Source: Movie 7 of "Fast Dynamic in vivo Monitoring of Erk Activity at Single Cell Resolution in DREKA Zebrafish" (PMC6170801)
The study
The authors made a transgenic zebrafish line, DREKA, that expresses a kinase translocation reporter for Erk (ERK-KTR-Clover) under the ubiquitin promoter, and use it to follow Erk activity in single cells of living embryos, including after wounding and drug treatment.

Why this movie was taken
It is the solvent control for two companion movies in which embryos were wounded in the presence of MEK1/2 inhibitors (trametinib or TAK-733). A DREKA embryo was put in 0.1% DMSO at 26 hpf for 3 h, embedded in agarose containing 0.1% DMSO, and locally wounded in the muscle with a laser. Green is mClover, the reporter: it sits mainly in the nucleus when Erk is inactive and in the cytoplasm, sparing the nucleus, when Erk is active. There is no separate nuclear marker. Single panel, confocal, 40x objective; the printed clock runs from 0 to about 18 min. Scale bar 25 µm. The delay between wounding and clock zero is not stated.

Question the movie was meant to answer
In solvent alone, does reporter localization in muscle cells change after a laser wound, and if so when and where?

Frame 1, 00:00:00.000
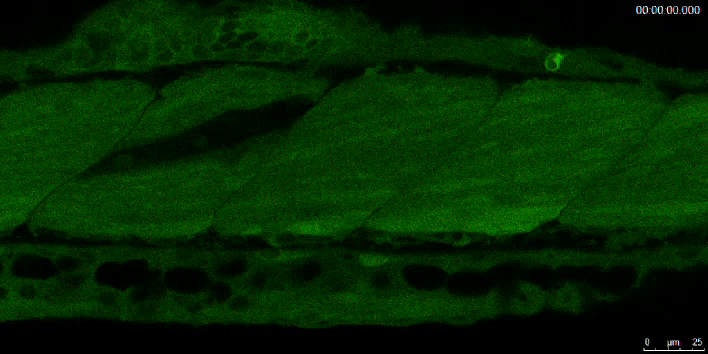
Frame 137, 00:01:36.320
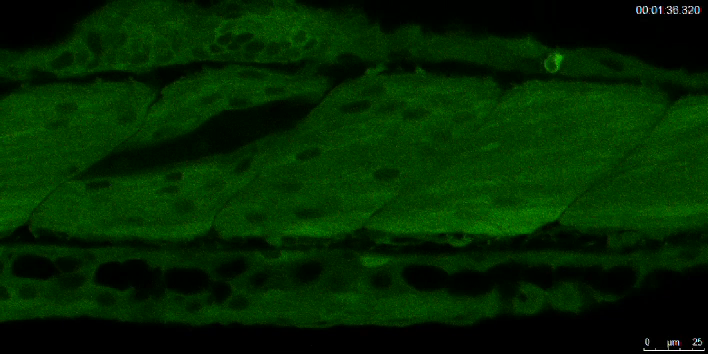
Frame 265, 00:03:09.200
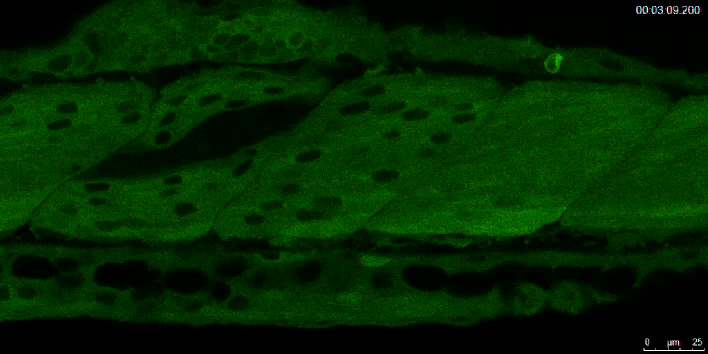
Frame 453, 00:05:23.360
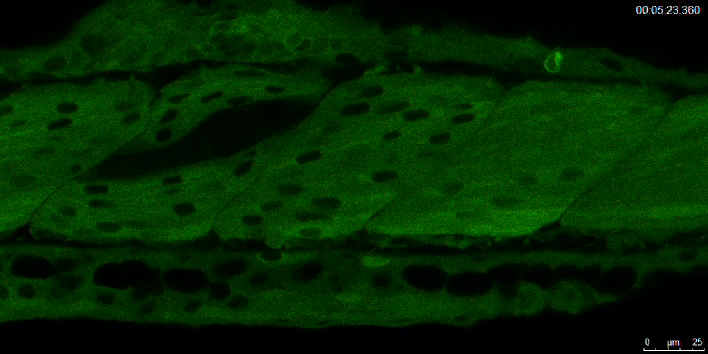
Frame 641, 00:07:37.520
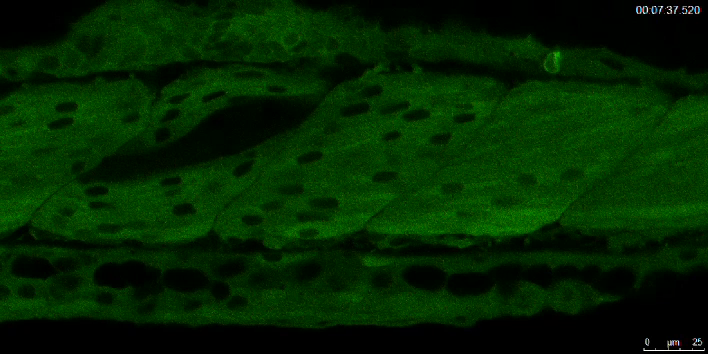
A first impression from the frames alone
The spread is stepped by segment: near-synchronous in the first myotomes, delayed and shallow one segment on, absent in the last. At 3:09 dark nuclei reach close to the far boundary of the neighbouring myotome, while fibres across that boundary are almost even. Nuclei there appear only at about 3 to 4 min, almost together despite different distances, and stay shallow. The last segment never shows ovals. Free diffusion should give a smooth gradient. Inference: the myoseptum may hinder the signal, or fibres within a myotome may share it (by coupling, or by Ca2+ or contraction), so that the segment acts as a signalling unit.

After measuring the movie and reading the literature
Wound-triggered Erk sometimes stalls at muscle segment borders
After a laser wound in zebrafish trunk muscle, some neighbouring muscle segments switched on Erk late or weakly although their cells were no further from the wound than responding cells elsewhere, but other segment borders made no visible difference.

No movie perturbs a segment border, coupling, calcium or contraction, and all wound movies analysed for timing are single planes from one embryo each. What follows is a pattern of timing, not a mechanism.

When muscle is lasered, the Erk reporter leaves surrounding nuclei within minutes. The first reader saw this spread as stepped by segment. In Movie 7 the neighbouring myotome behaves nearly as a unit: 17 nuclei over 10-62 um switch at 1.66 +/- 0.36 min with no distance trend, and all four well-fitted nuclei in the segment beyond are later, 2.80-3.93 min. But these segments do not overlap in distance and a distance-squared law fits almost as well (AICc -32.0 against -34.9). The opposite neighbour is mixed and looks distance-dependent, two borders show no clear step, depth does not favour a step, and the last segment has no identifiable nuclei.

Movies 3 and 4 separate border from distance better. In Movie 4, 4 of 4 wounded-segment nuclei at 6-21 um respond at about 2 min while 0 of 6 left-neighbour nuclei at 20-40 um respond before 17 min. In Movie 3, at matched distance from the wound edge, all four right-neighbour nuclei with a measurable half-time are later than all eight left ones and a fifth barely changes; measured from the laser circle, 7 of 8 are later than 6 of 6. Against this, one right nucleus is as early as the left (2.63 min), right responses vary widely, and one wounded-segment nucleus is late (3.58 min).

Altogether 2 of 9 scorable borders show a distance-controlled difference, 4 show a step confounded with distance and 3 show none. Inhibitor movies show no wave. I therefore keep a narrow claim: some borders, in these embryos, appear to delay or weaken the response. Hidden 3D wound shape or a septum breached on one side could produce the same asymmetry.

The paper attributes late or absent responses to being further away, and I found no border comparison in its text. Its plotted inactive cell 5 appears only 14 um from the wound edge against 58 um for responding cell 3, although from the laser circle the two are about equal, 89 and 95 um. Ten searches found no paper reporting the pattern. Deciding test: z-stacks with a nuclear marker after wounds placed beside a septum, scoring equidistant nuclei on both sides, repeated with defective borders.

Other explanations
1. Distance and source strength only (about 20%). For: Movie 7 alone cannot separate them; M0 timing looks distance-like; second-left nuclei in Movie 3 (0 of 3) and Movie 4 (0 of 3 clear) are also the furthest from the wound edge. Against: flat M2; matched-distance comparisons in Movies 3 and 4.
2. Unseen 3D wound geometry, or a septum breached on one side (about 20%). For: left-right asymmetry; elongated wound that keeps growing; results depend on how distance is defined. Against: the differences survive edge and laser-circle distances. Not excluded by single planes.
3. Focal depth, fibre type or maturity differing between segments (about 15%). For: few, faint M3 nuclei. Against: shallow M2 nuclei can be early (1.46, 1.21 min); Movie 3's weak segment holds bright in-plane nuclei. Untested with a fibre-type marker.
4. Separate releases mistaken for spatial steps. For: Movie 4 at about 17 min, when wounded-segment nuclei re-activate and both neighbours respond; the wound itself shows only a small frame-difference blip, so a second release is inferred. It explains the late firing, not why the near neighbours ignored the first release.
5. Drift, bleaching, repeated frames: excluded as cause.

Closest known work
Nearest opened paper: PMC6170801 (source). Same: the same movies, MEK-dependent spread from the wound, some cells inactive, simultaneous re-activation after a later rupture. New here: timing compared by segment at matched distance. PMC3280289 (opened at keyword passages): laser-injured zebrafish somitic muscle shows Xirp1 in targeted cells and direct neighbours hours later; no Erk, no border test. Abstract only, not opened: PMC10632249 (Erk waves along planarian body-wall muscle), PMC5847612 (stepwise Erk border in presomitic mesoderm, developmental), PMC13738708 (injury Ca2+ wave ending at a reproducible distance in endothelium). Searches on muscle coupling and myoseptal confinement returned no direct test; coupling remains a lead.

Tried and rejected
Segment as a signalling unit in general: rejected for M0 in Movie 7 and the right segment of Movie 3. Last segment silent: untestable. Free diffusion excluded by Movie 7 alone: rejected. 'Cell 5 is much nearer than cell 3': true only from the wound edge. Automatic detection in Movie 7 mixed nuclei with fibre stripes, so nuclei were hand-listed, unblinded. First Movie 4 timing used half the true interval; replaced in a check. Inhibitor movies: automatic blob medians 1.20 to 1.10 and 1.16 to 1.08; 9 of 132 and 7 of 140 positions drop by more than 0.25 and were not individually checked, though muscle nuclei visibly stay bright.

